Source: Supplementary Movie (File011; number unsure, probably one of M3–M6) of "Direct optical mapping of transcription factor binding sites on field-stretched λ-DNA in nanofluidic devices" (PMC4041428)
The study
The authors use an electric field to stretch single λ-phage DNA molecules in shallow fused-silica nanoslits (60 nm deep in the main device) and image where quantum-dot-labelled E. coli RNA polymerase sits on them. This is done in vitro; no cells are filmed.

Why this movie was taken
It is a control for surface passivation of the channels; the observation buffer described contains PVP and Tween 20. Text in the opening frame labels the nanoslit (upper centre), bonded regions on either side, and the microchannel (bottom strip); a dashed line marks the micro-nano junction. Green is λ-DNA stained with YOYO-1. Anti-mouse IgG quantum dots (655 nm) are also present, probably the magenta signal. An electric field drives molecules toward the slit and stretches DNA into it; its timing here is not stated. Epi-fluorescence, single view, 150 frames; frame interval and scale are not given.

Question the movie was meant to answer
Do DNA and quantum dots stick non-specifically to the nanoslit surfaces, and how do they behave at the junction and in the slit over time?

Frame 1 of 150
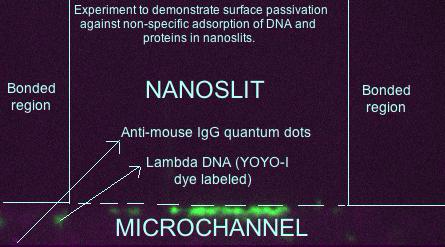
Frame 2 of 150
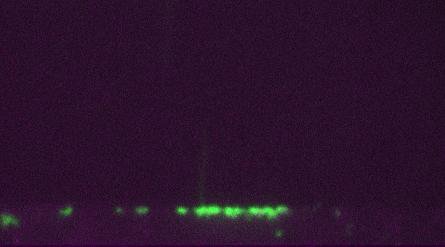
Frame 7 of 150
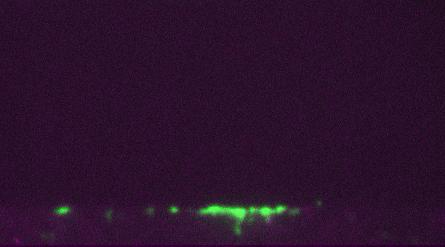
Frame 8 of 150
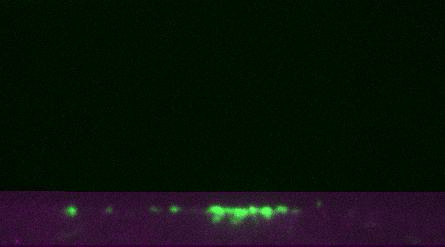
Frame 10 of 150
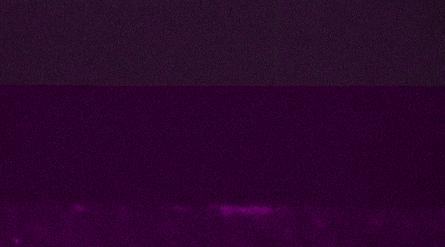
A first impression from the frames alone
A second fixed seat holds about one coil for most of the movie and refills after molecules leave. Seen: a discrete coil or dim remnant sits at nearly the same position in many sheets (2, 8, 13, 24, 30, 39, then dim at 42-48 and 81, and again at 85-94, 98, 103-115, 120, 124, 134), whether the main crowd touches it or has drawn back and left a gap (98-111). It loses DNA to the slit (the clump unravelling at 39-42; the paired entry at 108-109, where a compact coil stays) and is then reoccupied. My notes treated it as the crowd's barely moving front or an outlier. Its persistence after the crowd retreats is not explained by jamming. Inference: the edge has a seat that captures roughly one coil at a time but releases it more slowly than the lip gate does. Coils also pause at a place between this seat and the gate (57, 77, 120, 124), so the edge may carry several irregular seats.

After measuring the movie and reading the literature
DNA docks at fixed spots on slit's edge
While DNA waits to be pulled into a very shallow slit, one spot on the slit's edge holds DNA at nearly the same place in 104 of 145 movie frames, empties once almost completely and is filled again; why the spot is special was not tested.

The cause of what follows is untested: no topography of this edge and no second run were published.

YOYO-stained λ-DNA without end beads is pulled towards a shallow slit. Coils slide along the lip from both sides, gather in a bright crowd and enter as faint vertical threads. The first reader proposed a fixed seat at the far side of the crowd.

The kymograph that could have refuted this supports it. A separate vertical stripe stands at x≈280. A peak lies within x 276-284 in 104 of 145 usable frames and never in the gap at 270-275. Its position (SD 1.7 px) does not follow the crowd's last peak, which ranges over 235-268 (r=0.05). When the crowd draws back (about 98-115) the DNA stays.

The seat loses DNA to the slit, but not only so. Of six sharp falls, three have a thread rising at the same x: 39-42 (24.1k to 4.6k), 108-109 and 136-139 (23.4k to 6.1k). Three have none, one of them in the captioned first frame, and slow falls also lack threads. The average still separates (−2224 with a thread, +207 without, shift p=0.007), mainly from two events. The seat is empty in about 52-62, with only halo left, then slowly refills; later gains come from the crowd (100-102) and the microchannel (83-84, 127-129).

Two parts of the interpretation fail. Content ranges from none to roughly three coils, on a unit uncertain two-fold. Slower release is not shown: 0.024 entries per coil-frame against 0.025 at the main gate, with two clear events. Other preferred places appear at x≈226, 252 and more weakly elsewhere, but were not followed singly, and 23 of 49 entries occur away from the three sites counted.

Convergent drift explains why coils gather in the middle, not the fixed stripe with a gap. A small edge irregularity forming a pocket in the entropic barrier is the best inference (about 60%); a sticky patch or unlabelled debris (25%) would look much the same. Slow refilling and the featureless background step count against a strong pocket.

No other movie shows bead-free DNA. Two bead-tethered movies give hints of site reuse, one with p 0.04 at the lip but 0.08 at the thread bases.

The paper reports junction trapping only for beads. DNA waiting at an abrupt entrance, controlled by geometry, is known (PMC5634460). What remains is a modest new instance: one re-used docking site on a nominally uniform edge, in one movie.

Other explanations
1. Convergence of lip-parallel drift: coils move right at about +1 to +6 px/frame on the left and left at −1 to −4.5 on the far right, near zero over x 228-288. Real, and explains gathering in the middle. Alone it does not readily give an empty gap at 270-275 beside a stripe that stays put. Sole cause 12%; contributor very likely.
2. Sticky patch, unlabelled debris or a weakly adsorbed DNA remnant: 25%. Slight red excess at the seat after fitting bleed-through (+2.8 counts, column SD 2.0) is in its favour but within scatter. No labelled peak in frames 51-62 speaks against labelled debris only. This rival keeps the fixed seat and changes only its cause.
3. Crowd front or jamming: disfavoured by r=0.05 and by persistence at 98-115 with the crowd drawn back; about 2%.
4. Drift, hot pixel, splice: <1%.

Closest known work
PMC5634460 (Nat Commun 2017, nanofunnels; passages opened): single DNA molecules wait at a nanochannel entrance behind an entropic barrier, residence depends on field and entrance geometry, shaped entrances trap DNA stably; it cites Han and Craighead's entropic traps (1.4 µm / 90 nm steps, 30 µm wide). Same: waiting at a depth step, geometry controls entry. Differs: designed, single entrance there; here an unplanned fixed site on a nominally uniform wide edge. What is left as new is only that one such site, re-used by successive DNA, is visible in this movie. Source PMC4041428 (passages opened): bead trapping only. Searches returned no per-site map of a slit lip; they cover openly licensed papers only, so the physics-journal entropic-trap literature was not reached.

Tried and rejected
Crowd-front explanation (r=0.05). Splice, duplicate-frame and drift artefacts. One-coil capacity (rejected by intensity). Slower release than the gate (not shown; too few events). Every loss matched by a thread (rejected: 3 of 6). Lip notch from the blue background step: rows 206-209 at all x, too coarse. Labelled debris: no peak in frames 51-62. Thread mass as a molecule count: 1.6-10k per frame, too scattered. Site reuse in M6: p 0.04 at the lip, 0.08 at thread bases. Entry confined to few sites: 23 of 49 entries lie elsewhere.

